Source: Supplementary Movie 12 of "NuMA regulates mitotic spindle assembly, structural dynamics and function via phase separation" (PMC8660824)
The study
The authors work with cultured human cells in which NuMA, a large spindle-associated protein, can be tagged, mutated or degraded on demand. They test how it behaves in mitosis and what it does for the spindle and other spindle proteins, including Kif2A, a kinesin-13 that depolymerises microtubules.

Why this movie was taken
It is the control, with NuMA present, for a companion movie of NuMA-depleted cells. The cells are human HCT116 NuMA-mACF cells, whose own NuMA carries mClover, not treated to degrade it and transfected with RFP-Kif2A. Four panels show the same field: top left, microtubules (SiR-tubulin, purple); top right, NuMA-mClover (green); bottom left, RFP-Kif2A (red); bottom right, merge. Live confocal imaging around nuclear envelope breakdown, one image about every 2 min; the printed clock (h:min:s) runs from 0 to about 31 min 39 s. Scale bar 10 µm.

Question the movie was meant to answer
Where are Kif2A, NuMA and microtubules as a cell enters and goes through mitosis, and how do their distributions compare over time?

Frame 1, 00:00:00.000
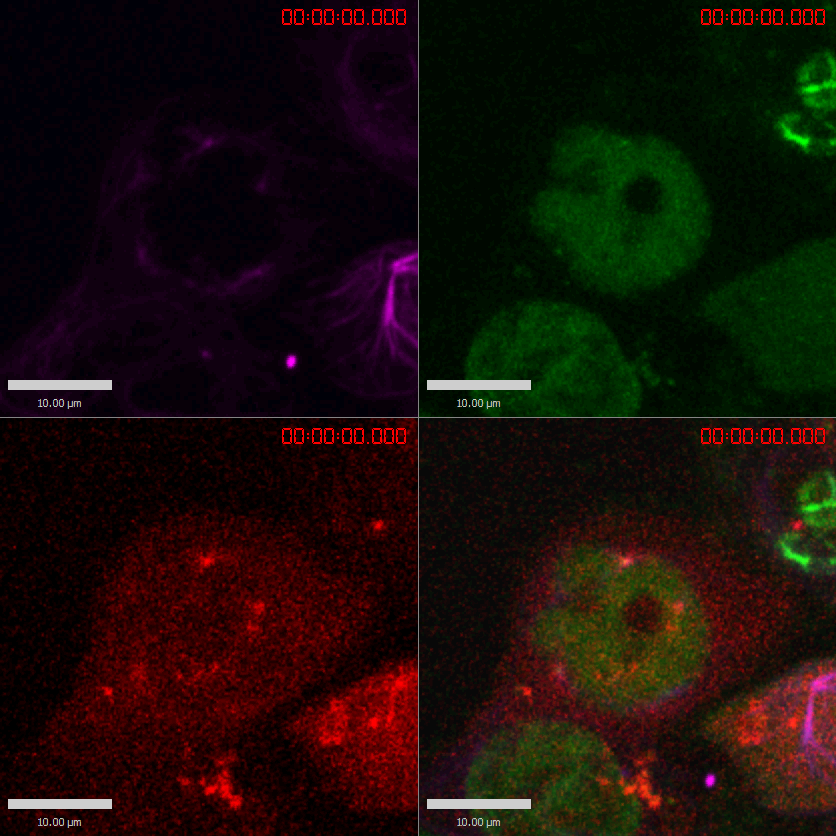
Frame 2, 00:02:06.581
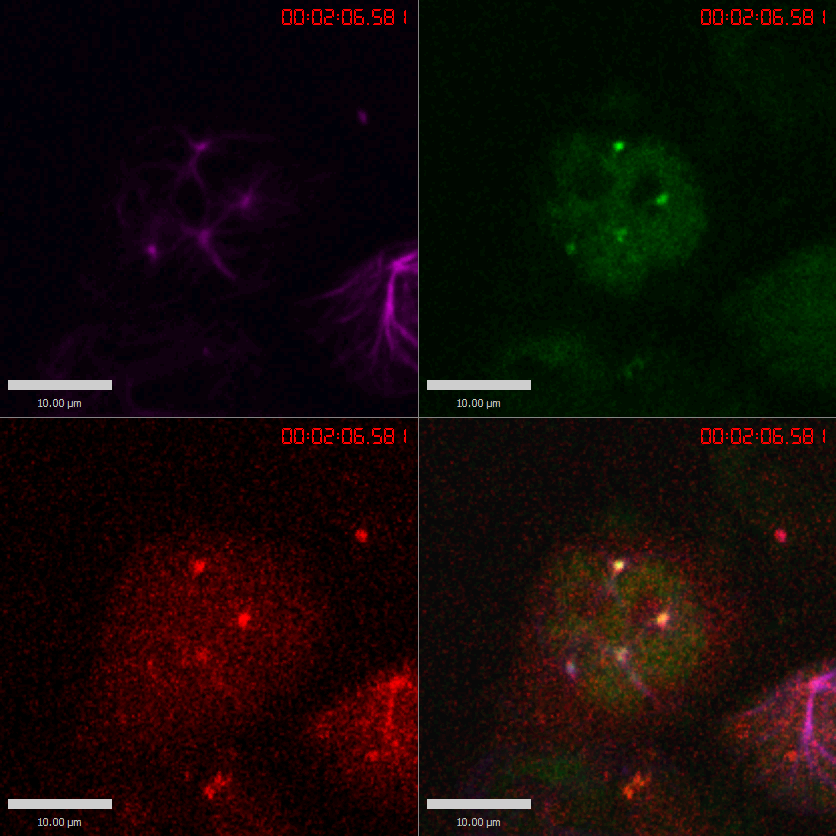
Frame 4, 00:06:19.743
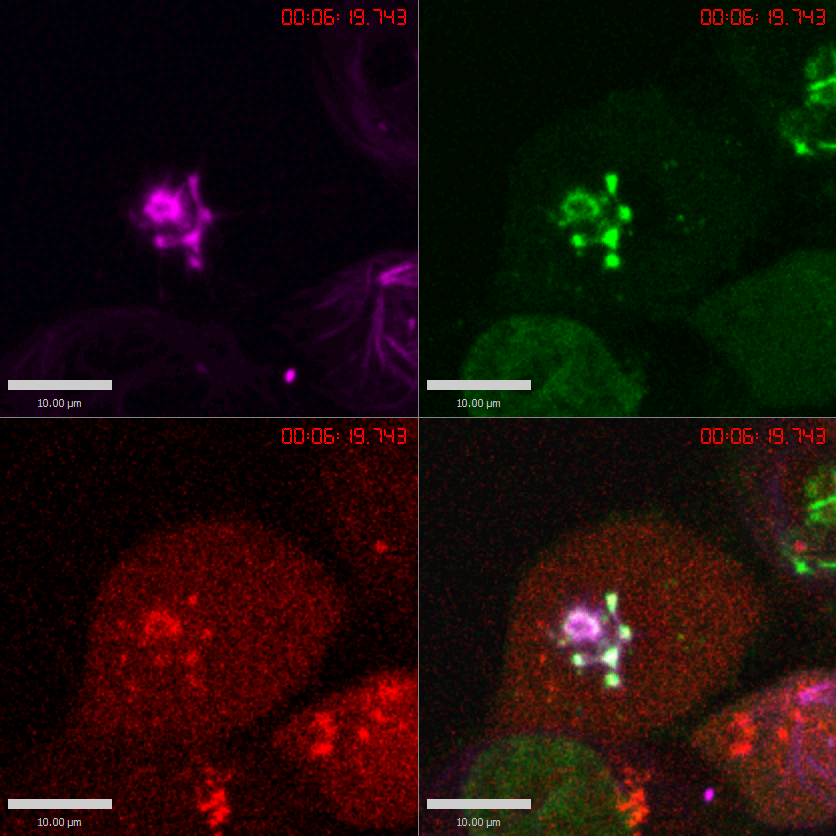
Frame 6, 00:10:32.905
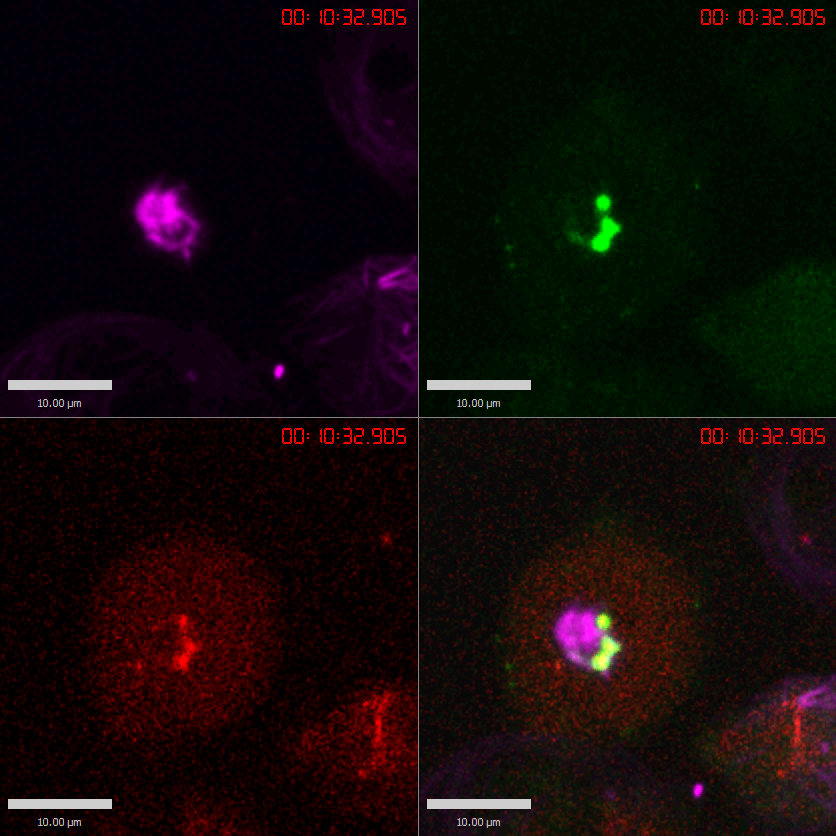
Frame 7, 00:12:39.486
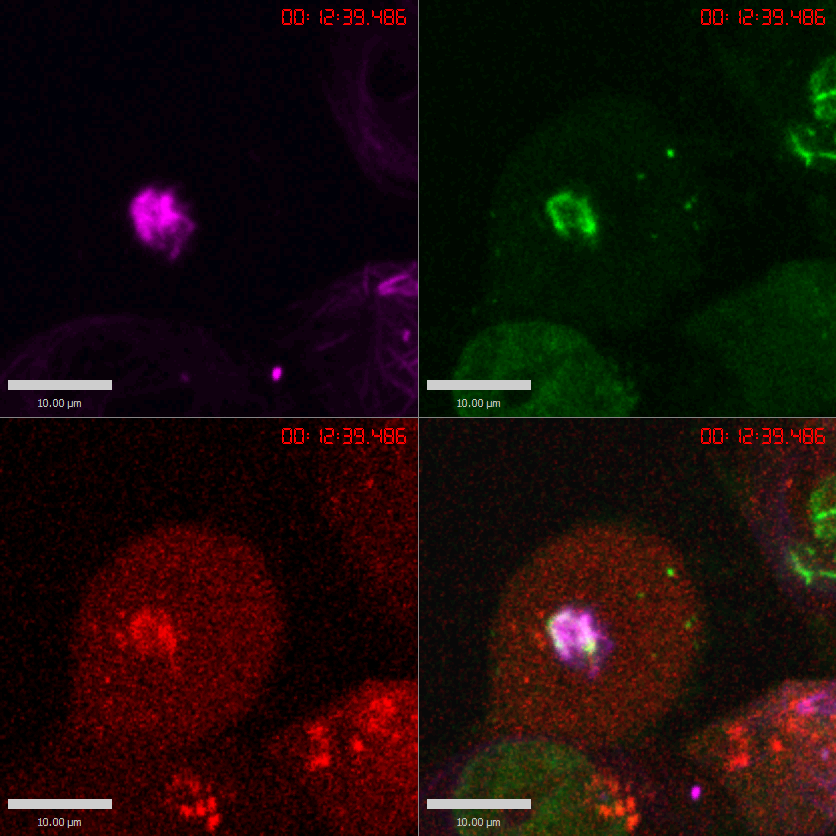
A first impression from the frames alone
A neighbouring cell holds very bright, straight and curved NuMA cables with no matching tubulin or Kif2A. Seen: this neighbour has NuMA in sharp bars and an arc, brighter than the even nuclear NuMA of the other interphase cells. The shape persists in frames 1, 3, 4, 5 and 7. It disappears in the two shifted planes (2 and 6), and only fragments reappear at the field edge later. SiR-tubulin runs around this region but does not trace the bars, and Kif2A shows only a dot beside them. Known: overexpressed NuMA can build filamentous nuclear scaffolds. Here the tag is on the cell's own NuMA, so a stable cable form would be unexpected. Inference: NuMA may have an ordered, microtubule-independent state besides the round mitotic puncta, perhaps in a cell expressing more NuMA or in an abnormal or recently divided nucleus. The notes do not mention this cell.

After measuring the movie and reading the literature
Bright NuMA bars in one cut-off neighbouring cell
One neighbouring cell, cut off by the edge of the picture, shows bright straight and curved bars in the NuMA channel for about 12 minutes, but the clearest bar lies along a faint microtubule line, so the movie does not support a microtubule-free NuMA cable.

The tests that would settle this (DNA, envelope, z-stack, untagged cells, microtubule removal) cannot be run on this movie, and the count is one cell in one movie.

Most NuMA in a non-dividing human cell fills the nucleus evenly. Here one neighbour, cut off at the upper right edge, has sharp bars and an arc in the NuMA panel. They are present in frames 1, 3, 4, 5 and 7, with 211-401 bright pixels against none in frames 2 and 6, and few saturated pixels. The upper bar is about 0.65 µm wide and 3.5-4 times as bright as an interphase nucleus in the field. It stays put over frames 1-5 and later moves.

The disappearances fit focus shifts, since another nucleus fades too. In frame 6 green loses the neighbour while the microtubule panel is unchanged (r 0.14 against 0.86). The channels do not always share a plane, which weakens every overlap claim, including mine.

The first reader saw no matching tubulin. For the clearest bar that is wrong: a faint microtubule line lies within 0.3 µm of it in 5 of 5 frames and is still there in frame 6, when green is absent. Against this, the lower bar has no microtubule peak of its own. Most small NuMA spots elsewhere carry a few units of excess microtubule signal, so a little bleed-through is possible. Kif2A is not consistently enriched.

The likeliest account, an inference at about 40%, is NuMA along clefts of an abnormal or recently re-formed nucleus. Lobed nuclei occur in the same line, though without bars. A microtubule-poor space beside the bars is only partly filled by NuMA, so the anatomy is unclear. A dying cell or green debris, or NuMA on microtubule bundles, are live rivals; a free cable is less likely.

Nothing similar appeared in 5 other movies sampled, three with endogenously tagged NuMA. Fig. 6d, which shows this experiment, is cropped to the dividing cell. Figs 1, 2, 4, 5, 6 and the supplementary pages viewed show no bars. Nearest known is the nuclear lattice of overexpressed NuMA, from a review; solid NuMA bending nascent nuclei without Aurora A is second. I found no report of endogenous NuMA bars, but one cropped cell is weak evidence for a new state.

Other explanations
1) Dying cell or green material that is not intact NuMA (about 25%). For: one cell, odd shape, NuMA-free space; irregular green clumps also occur in Movie 5 and beside a NuMA-depleted mitotic cell in Supplementary Fig. 6c. Against: the neighbour keeps a microtubule array and there is no matching red signal; those clumps are not bars.
2) NuMA coating microtubule bundles outside the nucleus (about 20%). For: co-linear upper bar and SiR line; NuMA binds microtubules. Against: very bright NuMA on faint SiR; lower bar unmatched; the far brighter microtubules of the lower-right cell carry no bars.
3) Microtubule-independent NuMA cable, the first reader's idea (about 10%). For: straight, bright, stable, lower bar without its own SiR peak. Against: SiR line under the clearest bar in 5 of 5 frames and still present in frame 6; one cell.
4) Display or decoding artefact (about 5%). Against: recurs in five frames, little saturation, moves with the cell. The loss in frames 2 and 6 fits a focus change, since other nuclei fade too.

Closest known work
Nearest opened: PMC8047419 (passages), a review stating that transient NuMA overexpression in HeLa makes a regular quasi-hexagonal nuclear lattice (it cites Gueth-Hallonet 1998; not opened). Same: ordered NuMA in or by a nucleus. Differs: here an endogenous tag, a few thick bars, one cell.
PMC12669695 (opened by passages): without Aurora A activity NuMA turns solid, stays at poles into telophase/G1 and nascent nuclei bend around it. Same: bright persistent NuMA by a misshapen nucleus. Differs: needs inhibition, mutation or forced multimers; pole masses, not bars.
PMC8660824 (opened): slow interphase NuMA-dNLS droplets containing microtubules; round, cytoplasmic, overexpressed mutant.
Left as new: only the sight of thick bars with the endogenous tag in one cell. Eight searches found no report; the index covers open titles and abstracts only.

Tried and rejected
Vanishing and return as assembly dynamics: rejected, other nuclei lose signal in the same frames. Bleed-through as the whole SiR line: unlikely but a small contribution is not excluded. Saturation: 3-30 pixels only. An ordinary round nucleus filled with NuMA: the microtubule-poor space is only partly filled. Kif2A colocalisation: no consistent enrichment. Object counts above threshold in Movie 5 did not separate spindle poles from other objects, so the survey there is by eye.

